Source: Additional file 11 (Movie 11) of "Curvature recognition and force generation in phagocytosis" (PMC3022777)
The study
The authors give living Dictyostelium discoideum cells, which are phagocytes, living budding yeast as rigid particles. The yeast are a Saccharomyces cerevisiae mutant arrested in budding, so that a mother cell and a bud form two convex lobes joined by a concave neck. They film how cells with fluorescently labelled proteins deal with this shape.

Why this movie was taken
It is part of the tests of which motor proteins matter when a cell handles such a particle. The cell filmed is a mutant lacking myosin-II heavy chains. It expresses LimEΔ-GFP, a label for filamentous actin (brighter where there is more of it), shown here in grey. Single-view confocal time-lapse; cells were overlaid with a thin layer of agarose. Brightfield images are interspersed between the fluorescence frames to show the particle. Frames are 1 s apart; no clock is visible in the frames supplied. Scale bar 10 µm.

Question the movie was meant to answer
How does a cell without myosin-II interact with a budded yeast, where and when does filamentous actin gather, and what becomes of the particle?

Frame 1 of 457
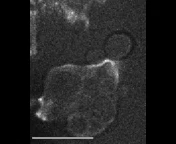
The cell is a Dictyostelium amoeba meeting a budded yeast, whose larger lobe is about 4 µm across and whose smaller lobe is about 3 µm. In phagocytosis, receptors binding the yeast wall normally trigger actin polymerization beneath the membrane, mostly through Arp2/3. This pushes a cup along the surface until its rim closes and the particle is enclosed in a phagosome. The budded shape tests this process, because the cup must pass from a convex lobe onto a concave neck and out again.

Myosin-II supplies cortical contractility and would be an obvious candidate for squeezing at the neck or closing the rim. This mutant lacks its heavy chains, so whatever the cell does to the yeast must come from actin assembly and other motors.

The cell now appears to be at first contact, or just before it. LimEΔ-GFP shows a continuous band of F-actin along the cortex facing the yeast, strongest where the cell edge rises toward the neck region and the larger lobe, and extending down the adjacent flank. No actin-lined arms surround either lobe, so there is no cup yet. The band may be a response to the yeast or simply a leading edge that has run into it. Separate F-actin clusters at the far side of the cell, probably protrusions or adhesion sites, show that actin assembly is not confined to the yeast side.

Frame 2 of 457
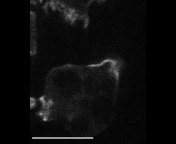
The cell is keeping its F-actin concentrated where it faces the yeast, and it has not begun to wrap either lobe. The strong LimEΔ-GFP band starts abruptly beneath the smaller lobe, rises toward the neck and continues under the larger lobe, using the yeast's position in the previous frame because this one is fluorescence only. The cortex just beyond the smaller lobe is much weaker. This match makes a local response to contact more likely than a leading edge that happened to run into the yeast, though one second cannot settle it.

Beside the larger lobe, F-actin forms a hazier patch extending slightly outside the sharp edge. This could be a thin protrusion partly out of focus, and a possible site for a cup arm, but it has not clearly advanced.

The far-side F-actin has spread into several patches, consistent with rapid actin turnover in protrusions or adhesions, so actin assembly remains active away from the yeast without myosin-II.

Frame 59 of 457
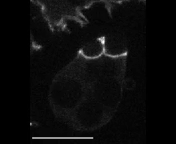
The cell has committed to the yeast, building a shallow cup under each lobe and driving a thin F-actin-rich process into the neck between them. By about frame 31 the cortex fits both lobes and carries a nub at the neck. The nub then elongates to roughly 2.5 µm by frame 59, about 0.1 µm/s, and its bright, flared tip leans toward the smaller lobe. Because it runs past the narrow junction, it is probably a fold wrapping around the neck, seen in section. The outer rims also concentrate F-actin but advance far less, especially beside the larger lobe. The concave neck therefore does not stop the cell, and myosin-II is not needed to enter it; localized actin polymerization, perhaps aided by class I myosins, probably pushes the membrane along the wall.

F-actin on the flank and far side fades early, leaving assembly focused on the contact. This supports a particle-induced response; the flank patch noted earlier produced no lasting arm.

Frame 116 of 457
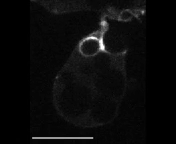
The cell has now wrapped the smaller lobe while leaving the larger one mostly uncovered. The neck process splits into two F-actin-rich branches, one along each lobe. From about frame 69 the outer rim climbs over the smaller lobe at roughly 0.1 µm/s, and by about frame 87 it has met the neck-derived branch, closing a ring about 3 µm across in this section. Opposing actin-driven edges can therefore converge without myosin-II.

F-actin then builds into a thick bar at the neck. Because the bar runs unbroken between the lobes, the section probably misses the narrow yeast junction; it may cut an actin collar clamped around it. The ring therefore does not prove a sealed phagosome.

On the larger lobe, the inner arm keeps advancing, more slowly, but the outer rim stalls and F-actin beneath the lobe fades by frame 116, so assembly there is being lost while the neck retains it. A neighbouring cell now touches the arm's tip, making its true end uncertain.

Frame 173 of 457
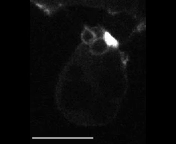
The cell is giving up the larger lobe while holding the neck with a growing mass of F-actin. Beneath the larger lobe, the outer cup loses its LimEΔ-GFP by frame 125, and by about frame 135 the cortex has rounded off and withdrawn. As this support is lost, the larger lobe swings outward by about 2 µm, and the neck mass turns with it by roughly 35°, staying between the lobes. The yeast therefore probably still pivots as one body. The inner arm stops advancing, stays up until about frame 145, then collapses by frame 154 as F-actin ruffles gather beside the smaller lobe.

The neck bar meanwhile thickens from roughly 0.8 to 1.6 µm, mostly by frame 154, then holds. Assembly there evidently outpaces disassembly. The cell is probably trying to close its cup at the concave neck, where the rigid junction would keep the rim from sealing. Such a build-up clearly does not require myosin-II, but it does not prove constriction or cutting of the yeast.

F-actin around the smaller lobe fades, as on maturing phagosomes, although closure remains unproven. The new, smaller ring beside it may be a macropinocytic cup. Fresh flank F-actin shows that the cell can still protrude elsewhere.

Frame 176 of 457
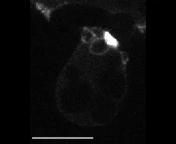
The cell still holds the yeast at the neck without resuming the engulfment of its larger lobe. The brightfield view shows the larger lobe outside the cell, with the dense F-actin mass pressed against its base. That mass keeps its size and place over these 3 s, so assembly and disassembly are probably near balance, and this hold needs no myosin-II.

The F-actin ring on the cell side of the mass marks the wrapped smaller lobe: it can be followed without a break since it closed around that lobe, and it stays nearly 3 µm across. Its interior looks pale, but this lobe was already much fainter than its partner in the first brightfield view. The darker, yeast-textured body just beneath the mass is a different object. An F-actin-poor space of its size already lay under the larger lobe by about frame 64, before the ring had closed, so it is an earlier meal. Other yeast-like bodies deeper inside suggest that the mutant has completed several such meals.

The small ring farther from the neck becomes patchier, perhaps as its actin coat disassembles, though three seconds is too short to be sure.

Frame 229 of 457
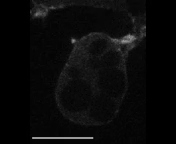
The cell is ending its hold on the neck by dismantling the F-actin mass there. The mass stays dense until about frame 192, is much reduced by about frame 204 and is gone from its old site by 216–220, so it is lost over some 20–25 s. Disassembly now outpaces assembly; coronin, cofilin and Aip1 are likely contributors, none of them imaged here.

A thin, smooth cortex then spans the former neck site, with cytoplasm between it and the ring beneath. The ring keeps its roughly 3 µm, nearly rigid outline while losing its actin coat, almost completely by 229. This fits an internalized smaller lobe, since a soft macropinosome would probably shrink or deform. The cup has therefore probably sealed, and the yeast may have been severed, without myosin-II; only brightfield can show where the larger lobe is.

Freed actin subunits may feed fresh protrusions: thin projections rise and retract opposite the neck, and from about frame 215 an F-actin-rich one near the old neck site meets the neighbouring cell.

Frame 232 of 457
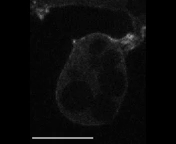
The cell still touches the yeast's larger lobe, which brightfield places outside the cell, wedged against the neighbouring cell as a round body about 4.5 µm across. Its underside fits the concave stretch of cortex, where LimEΔ-GFP brightens slightly. The adjacent F-actin mass changes from compact to patchier and broader, consistent with fast turnover, but no arm advances around the lobe. This corrects my picture of a mere cell-to-cell protrusion: that actin sits at the lobe's flank and could belong to either cell.

Inside, the swallowed smaller lobe is the pale, rounded compartment where the F-actin ring has just faded. It shows little yeast texture, as this lobe did from the start, but it can be traced back to the ring that closed around it. The darker, yeast-textured body nearly 3 µm across that lies deeper is an earlier meal.

Cortex and at least 1 µm of cytoplasm now separate the swallowed lobe from the external one, with no visible neck, where the F-actin mass had been clamped. That suggests severing without myosin-II, but a link outside this section remains possible.

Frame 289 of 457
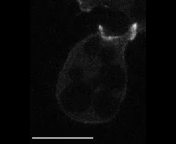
The cell is now making a fresh attempt on the larger lobe, building an F-actin-rich cup around it without myosin-II. Its inner width, about 4.6 µm, matches the lobe seen in the last brightfield view. One arm starts as a nub by frame 251 and lengthens slowly. Opposite it, F-actin stays diffuse until about frame 270, then drives an arm up by nearly 2 µm in some 9 s, faster than the earlier cups. Progress then slows, with the cup about half-way around.

LimEΔ-GFP brightens in both arms by frame 289 while the base thins, so assembly probably shifts toward the advancing margins as the base disassembles its actin. The neighbour's cortex still arches over the lobe's far side and may obstruct closure.

This corrects my statement that the cell was giving the lobe up: it had paused. The unbroken base shows no neck in this section, favouring separation without proving it. A flank actin patch, perhaps an abortive macropinocytic cup, is gone within seconds.

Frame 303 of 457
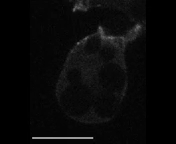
The cell's second attempt on the larger lobe has stalled: both arms lose F-actin and neither closes around the yeast over these 14 s. The arm beside the neck-side flank stays about where it was and gradually dims. The opposite arm fades from its root while keeping a weaker F-actin tip, and leans outward by roughly 0.7 µm as dim, cytoplasm-like signal fills it. That signal now joins it continuously to the cell body, making it more likely that this arm belongs to our cell rather than the neighbour.

The base keeps a thinning F-actin line, so the shift of assembly toward the margins that I proposed has not been sustained. Disassembly probably now exceeds assembly across the cup; the lobe's size or the neighbour still pressed over it could be limiting advance.

Bleaching alone does not explain the loss, because new F-actin patches appear on the adjacent flank from about frame 294 and the neighbour's ruffle brightens. The flank patches drive no visible protrusion.

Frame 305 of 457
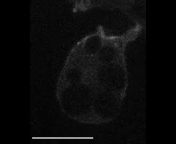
The cell keeps its stalled cup pressed against the larger lobe, with no measurable advance or retreat in 2 s. Brightfield now confirms what the cup holds: a round, yeast-textured body about 4.4 µm across, seated on the F-actin-lined base. The two arms reach only partway up its sides, leaving its far side uncovered by this cell in this section. LimEΔ-GFP persists along the base and arms with only small fluctuations, so some actin remains at the contact without driving the rim forward.

The swallowed smaller lobe lies just inside the neck-side flank, as a pale compartment nearly 3 µm across that excludes LimEΔ-GFP. It has kept its size since it lost its F-actin coat, as a rigid yeast lobe should. About 1.6 µm of cytoplasm and an unbroken cup base separate it from the external lobe, with no neck visible. This strengthens the case that the smaller lobe was swallowed and separated without myosin-II, although a link outside the section remains possible. The darker yeast-textured body beneath the cup is an earlier meal, as are probably the larger yeast-like bodies deeper inside.

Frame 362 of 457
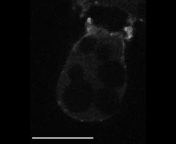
The cell is making a third attempt on the larger lobe, after dismantling one side of the stalled cup. LimEΔ-GFP flares at the tip of the neck-side arm and along the base at about frames 311–316, whereas the opposite arm fades away by frame 324. F-actin along the base then traces a shallow curve beneath the lobe until about frame 333. The base dims, and from about frame 343 the arm on the neck-side flank shifts outward and upward by nearly 2 µm, about 0.1 µm/s. Cytoplasm-like signal fills this arm, and by frame 362 its tip is rich in F-actin. Actin assembly therefore seems to come in rounds, each restarting without myosin-II.

A dense F-actin mass appears opposite by frame 353 and enlarges, perhaps a renewed arm, but its faint link to the cortex leaves the neighbour as a possible source. The lobe's far side is still not enclosed by this cell.

Small F-actin spots that come and go along the flanks are probably endocytic sites; they produce no protrusion.

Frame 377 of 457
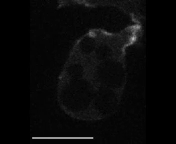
The cell is withdrawing the cup arm on the neck-side flank and extending the opposite one. On the neck-side flank, the tip loses F-actin and sinks into the cell body by about frame 375, so the advance I reported did not last. A small F-actin ring, just under 1 µm across, remains at its base from about frame 369; it may be a macropinosome formed as the arm folded back, or a fold seen in section.

Opposite, cytoplasm-like signal connects the dense F-actin mass to the cell by frame 367, showing that this source, left uncertain last time, is largely our cell. The protrusion moves outward by over 1 µm, and F-actin then concentrates along its outer edge where it meets the neighbour. Actin assembly has probably shifted there.

The neighbour's process near the failed arm also pulls back, yet the facing cortices remain about 4.4 µm apart, consistent with the lobe still sitting between them. This third attempt without myosin-II therefore remains one-sided, with no closure.

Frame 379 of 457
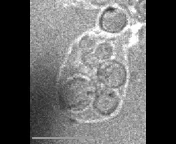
The cell has not changed measurably in these 2 s, but brightfield shows where its third attempt stands: the larger lobe is still outside, about 4.5 µm across, held between the cell's shallow, concave cortex and the neighbour. This confirms my inference from the gap between the two cells. F-actin persists beneath the lobe and more strongly in the arm opposite the neck-side flank, but no arm encloses it.

The swallowed smaller lobe remains beneath the neck-side flank, still nearly 3 µm across. It now lies about 2.2 µm from the larger lobe, up from about 1.6 µm in the last brightfield view, and the distance between their centres has grown from about 5.2 to 5.8 µm. Two lobes still joined by a rigid neck should not drift apart, so this favours separation without myosin-II beyond the mere absence of a visible link.

The other yeast-textured bodies inside lack bright F-actin coats, as expected of older phagosomes. Having already swallowed particles nearly as large, the cell is probably not stopped by the lobe's size alone.

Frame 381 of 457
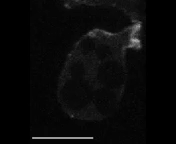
The cell has not advanced around the larger lobe in these 2 s; its third attempt remains one-sided. LimEΔ-GFP is densest along the outer side of the arm opposite the neck-side flank, in two foci, one near the tip and one lower down, with weaker signal between. Actin assembly is thus probably favouring the side facing the neighbour over the surface touching the yeast, which carries only a thin line. Such an arm would push outward or adhere more readily than wrap the lobe.

On the neck-side flank, only a small F-actin patch remains where the failed arm folded back, with no new protrusion.

Inside, the bodies identified in brightfield match areas that exclude LimEΔ-GFP and lack F-actin coats. The swallowed smaller lobe is among them, just beneath that small patch, as expected of a phagosome that has shed its actin. Cytoplasm still separates it from the larger lobe, so severing without myosin-II remains likely, though it was not directly seen.

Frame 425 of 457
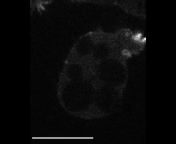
The cell is abandoning its third cup and turning the remaining arm into a pseudopod directed away from the larger lobe. LimEΔ-GFP beneath the lobe fades almost completely by frame 396, and the cortex there flattens. In the arm, the two F-actin foci spread apart, then ruffles extend from the lower one. By frame 410 the strongest F-actin lies between them at the front, and by frame 418 the lobe-side tip has dimmed as cytoplasm fills a broad protrusion. This supports the outward push suggested last time. Assembly at the new front probably competes with the cup for actin and its regulators, and it proceeds without myosin-II.

A pocket between protrusion and flank gives way to an F-actin ring about 1 µm across by frame 425, perhaps a macropinosome. The small ring on the neck-side flank compacts and then loses its F-actin, favouring a macropinosome over a fold.

The neighbour has parted from the arm. The gap still has room for the larger lobe, but only brightfield can show whether it remains there.

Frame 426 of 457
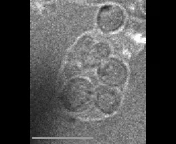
The cell has left the larger lobe outside but still touches it. Brightfield settles the question left open last time: the lobe, about 4.4 µm across, rests on the cell's flattened cortex with the neighbour's cortex over its far side. The bright rim around it is probably refraction, because LimEΔ-GFP showed almost no F-actin beneath it one second earlier. Contact is therefore persisting without a cup, probably through adhesion or because the neighbour and agarose confine the yeast. F-actin remains concentrated in the protrusion beside the lobe, directed away from it.

The lobe looks round, with no neck or bud stub facing the cell. The swallowed smaller lobe, beneath the neck-side flank, has moved farther off: nearly 3 µm of cytoplasm now lies between them, and their centres are about 6.4 µm apart, against about 5.8 µm in the previous brightfield view and about 5 µm when the F-actin mass had just left the neck. A rigid, still-budded yeast could not open up in this way, so the two lobes have been separated without myosin-II, even though the cut itself was not seen. The earlier meals deeper inside are unchanged.

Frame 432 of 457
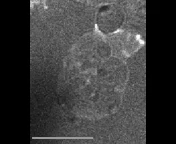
The cell appears to be starting a fourth attempt on the larger lobe, restoring F-actin beneath it without myosin-II. From about frame 430, LimEΔ-GFP strengthens in two patches. One climbs roughly 1.5 µm up the lobe on the neck-side flank; the other runs along its underside toward the protrusion. Signal between them is weaker, so assembly is probably restarting at the edges of the contact, where a cup rim would form. The general brightfield edge contrast fades while these patches brighten, which argues against refraction alone. The focal plane is moving over these frames, however, as the blurring deep phagosomes show. The patches may therefore have formed earlier, out of this plane, and their onset cannot be timed to the second.

The competing pseudopod is not visibly advancing: its front F-actin mass becomes smaller and separates into two foci, and the lower focus weakens. Part of this could also come from the changing plane, so a return of actin to the yeast contact is only a possibility.

The swallowed smaller lobe is poorly resolved at this focus, with no visible link, and most of the larger lobe is still uncovered by this cell.

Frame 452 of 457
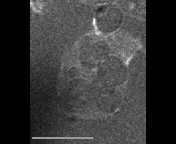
The cell is sustaining its fourth attempt on only one side of the larger lobe, again without myosin-II. The neck-side arm drops out of view at about frames 434–437 and returns complete within a single second at 438. A structure cannot be dismantled and rebuilt that fast, and the whole picture shifts with it, so the section moved off the arm and back. From about frame 442, at steady focus, its F-actin-rich tip climbs to roughly the lobe's equator, a net gain of about 0.9 µm, while a thicker F-actin patch stays at its base. Because the signal hugs the yeast wall, contact-guided polymerization is probably pushing the membrane forward. On the protrusion side, the other patch is reduced by frame 439 to a thin line along the lobe, so a second arm does not develop in this plane.

The pseudopod's front mass is brightest while the plane is displaced, so its apparent peak near frame 433–435 is uncertain. After focus returns it thins around a small dark compartment, perhaps a macropinosome, by frame 442, then largely disappears as the front withdraws slightly. This precedes most of the arm's advance and is compatible with competition for actin. However, the lower focus persists, so assembly has not simply returned to the yeast. The lobe remains unenclosed.

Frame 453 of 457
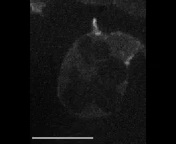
The cell has not measurably changed its fourth attempt in this second, but with the brightfield contribution gone, LimEΔ-GFP shows how one-sided the cup is. The neck-side arm is a genuine, thin F-actin-rich sheet or process, seen edge-on, about 2.7 µm tall. Its tip is where it was, and its F-actin-rich base still anchors it to the cortex. Polymerization is therefore strongly confined to this margin of the contact without myosin-II.

On the protrusion side, only weak, patchy cortical signal remains where I described a thin F-actin line along the lobe; much of that line was probably refraction at the yeast edge. The protrusion's lower F-actin focus persists, so its assembly still coexists with the arm's.

Large regions that exclude LimEΔ-GFP match the internal yeast-like bodies, among them the swallowed smaller lobe and the earlier meal beside it, which nearly merge in this view. They lack actin coats, as expected of older phagosomes. This adds no new evidence on severing.

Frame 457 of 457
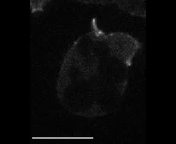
The cell ends the movie with its fourth cup still one-sided: over these 4 s the neck-side arm neither advances nor retracts. Its tip stays F-actin-rich and its height remains about 2.7 µm, while the arm smooths into a curve that probably follows the yeast wall. The main change is at its base, where F-actin spreads roughly 0.5 µm beneath the larger lobe and gathers into a brighter focus. Actin assembly may be extending along the contact, but no second arm rises. In the protrusion, F-actin along the front edge shrinks into the persistent lower focus, without forward movement.

The gap to the neighbour still has room for the larger lobe, which therefore probably remains outside. Across the movie, this cell repeatedly built cups and a dense F-actin mass at the neck without myosin-II. It swallowed the smaller lobe, which then drifted away from the external one, so the yeast was separated, although the moment of severing was not seen. No attempt on the larger lobe visibly closed.

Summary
A Dictyostelium phagocyte lacking myosin-II applies membrane to yeast through local actin polymerization. Actin-rich rims advance along the wall, and older contacts lose their F-actin coat. At the start, LimEΔ-GFP already lined the cortex facing the yeast. By about 1 min the cell had a shallow cup under each lobe and a process in the neck. Between about 70 and 87 s, edges converged around the smaller lobe at about 0.1 µm/s, while the larger lobe's cup stalled and withdrew by about 150 s. F-actin built up at the neck into a dense mass 1.6–1.8 µm thick, which swung with the larger lobe, stayed dense until about 192 s and was gone by about 216–220 s. The phagosome around the smaller lobe lost its actin coat by about 230 s and kept its size of nearly 3 µm, while its distance from the external larger lobe grew, between centres, from about 5 µm to 6.4 µm by 426 s. The cell then made three more partial cups on the larger lobe (about 250–303, 310–377 and 430–457 s). Between the last two it extended a pseudopod away from the lobe. None of these cups visibly closed.

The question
The movie answers most of it. Without myosin-II, the cell still recognizes both lobes, enters the concave neck and gathers F-actin there. F-actin appears first along the contact (frames 1–59), then in the advancing rims and most strongly at the neck (about frames 97–204), and later in repeated cups around the larger lobe (289–305, 362, 432–457). The larger lobe is outside in the brightfield views at about frames 174, 231, 304, 379 and 426, and was probably still there at the end. The smaller lobe was swallowed: its F-actin ring can be followed into a lasting phagosome. A darker yeast-textured body near it was there before that ring closed and is an earlier meal. No neck is visible later, and the two lobes drift apart, which a rigid budded yeast cannot do, so the particle was separated without myosin-II. The cut itself was never seen. In another movie of the same study (Movie 2), a cell not described as a myosin mutant severs a budded yeast after a similar neck accumulation, so the sequence looks alike. One mutant cell cannot show whether myosin-II affects speed or success.

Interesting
1. The cell retries the larger lobe in rounds about 1–2 min apart, suggesting an excitable actin network or a refractory period. I am confident of the repeats, but not of a rhythm or mechanism, and changing focus blurs the start of the last round. Imaging PIP3 or active Ras with LimEΔ in many cells, with and without neighbours, would test this and whether crowding blocks closure.

2. The neck F-actin mass persists for roughly 100 s, then disappears over about 20–25 s. In Movie 2 the outer lobe breaks free while the neck mass is still present, and the mass then dissolves over about as long. Severing or sealing may thus trigger disassembly here too, but that is a guess. A membrane marker, fluorescent yeast wall and external quencher could time sealing and severing, while coronin or Aip1 mutants would test disassembly.

3. F-actin leaves the cup as the pseudopod takes over (about 381–425 s), which suggests competition for actin or regulators. Confidence is low: some foci coexist, and part of the later exchange between pseudopod and arm (about 430–438 s) coincides with focus changes. Local chemoattractant pulses and 3D quantification of LimEΔ and Arp2/3 could test it.

